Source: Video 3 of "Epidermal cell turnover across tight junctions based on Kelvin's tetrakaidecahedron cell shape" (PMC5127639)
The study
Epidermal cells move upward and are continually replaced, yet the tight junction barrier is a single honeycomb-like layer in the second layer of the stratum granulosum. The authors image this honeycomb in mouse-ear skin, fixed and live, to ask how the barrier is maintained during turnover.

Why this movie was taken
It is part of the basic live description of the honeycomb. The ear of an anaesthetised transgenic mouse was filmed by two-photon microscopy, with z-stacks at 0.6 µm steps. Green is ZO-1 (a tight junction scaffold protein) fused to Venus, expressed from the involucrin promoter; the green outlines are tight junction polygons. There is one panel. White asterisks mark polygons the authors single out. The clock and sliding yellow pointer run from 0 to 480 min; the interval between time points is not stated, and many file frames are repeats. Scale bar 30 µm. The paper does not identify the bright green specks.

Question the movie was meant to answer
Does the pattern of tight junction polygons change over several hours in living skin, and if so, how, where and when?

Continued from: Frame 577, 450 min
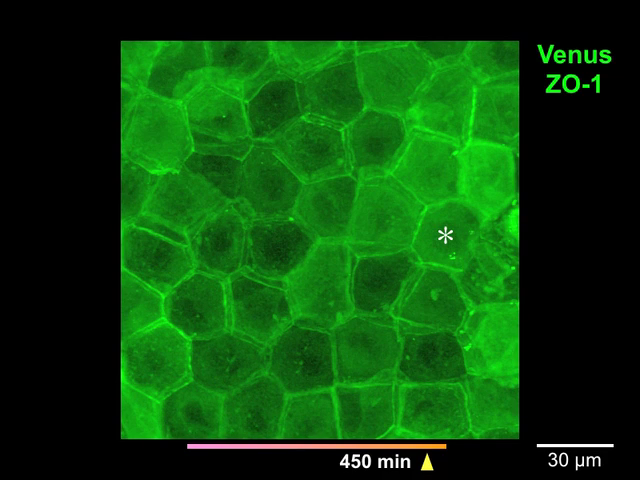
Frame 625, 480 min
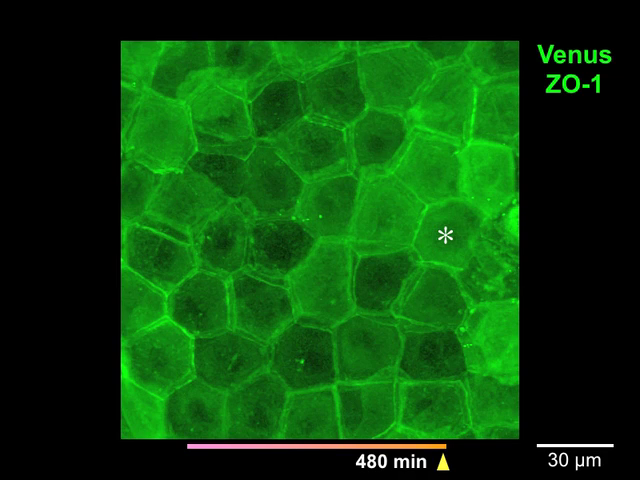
The asterisked keratinocyte keeps its newly visible outline to the end: Venus-ZO-1 lines still run along its left, lower and upper sides at 480 min. They have now lasted about an hour, which argues against a momentary focus error, but ZO-1 recruitment and an existing belt exposed as an overlying cell left both remain possible. The specks inside it have gone without affecting its borders, while its right side is still unclear, so a closed polygon is not shown.

The first asterisked cell keeps its paired upper, left and lower-left borders, though on the left the later, inner strand is now much the fainter of the two. Two belts have thus coexisted for over six hours, which would let a successor be sealed before the older junction is dismantled, but the handover is not completed in this cell.

At the tissue's upper left, the cell that lost its upper-right belt has not regained it, and the straight belt above it has faded almost completely, leaving thinner lines on either side.

Cells on the left have shifted a micrometre or two without exchanging neighbours, probably through tissue movement. Over eight hours the honeycomb keeps its overall pattern, with belt gain and loss confined to single cells and sides, as staggered turnover would predict.

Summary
Granular-layer keratinocytes are joined by tight-junction belts that limit leakage between cells, and Venus-ZO-1 marks the scaffold beneath them. From other work, tight junctions form in the second granular layer and the cells above die and cornify (PMC10744242), so each successor must be sealed before the old belt goes. Over 480 min most cells kept their neighbours, and the seal looked continuous where traceable.

The first asterisked cell had a single, thin outline at 30 min. New lines came up on several sides at 60 min and made a nearly complete second outline by 90 min, 2–3 µm from the first; both remained at 480 min. The second asterisked cell was bounded mainly by steps in diffuse Venus until crisp left, lower and upper lines appeared between 390 and 420 min.

Belts were also lost. A cell at the upper left lost one side by 330 min and most of a second by 390 min, with finer lines appearing beyond the second. The straight belt above it faded from about 300 min, and the strongly outlined central cell faded gradually. No complete handover round a whole cell was followed.

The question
Yes, the pattern changes over hours, in single cells and single sides at different times, while the surrounding honeycomb persists. In the first asterisked cell a second polygon appears beside the existing one within about an hour (30 to 90 min), and the two coexist for over six hours. In the second, most of an outline appears within 30 min (390 to 420 min) and lasts. At the upper left, sides of an existing polygon disappear over one to three hours. At the upper right, a frayed border is succeeded by one strong line at 300 min and later. The older lines of the first cell did not fade as the new ones rose, and control borders near the second cell did not change, so a field-wide focus shift does not explain these gains. In ZO-1-Venus mice, new junctions form alongside old ones at slightly lower positions (PMC6565750); depth cannot be read here, so local tilt, or exposure of a belt already built, remains possible in individual cases.

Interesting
1. The central cell's granular interior and heavy outline fade together, gradually from about 120 min to after 270 min, while a neighbouring cell's texture does not change. A cell near the end of its time in the seal may be cornifying as its belt is dismantled; depth change is an alternative. Confidence is high for the change and low for the cause. Individual z-slices with membrane and nuclear labels would test it.

2. A small round dark spot beside the second asterisked cell persists from 0 to 390 min and vanishes by 420 min, in the same step as the crisp outline appears and the interior brightens. If it belonged to an overlying cell, the outline may have been uncovered rather than newly built. Confidence is moderate for the coincidence and low for the cause. Depth-resolved imaging and photobleaching of ZO-1 would separate exposure from recruitment.

3. The very dark, punctate cell at the tissue's right side is progressively filled by a bright body from about 210 min and is hardly recognisable at 480 min, with irregular strands beside it. It may have been cornifying or dying over a brighter successor, or have moved out of view. Confidence is low. A calcium or pH sensor, a death reporter and a permeability tracer would show its fate and whether the barrier stayed sealed.

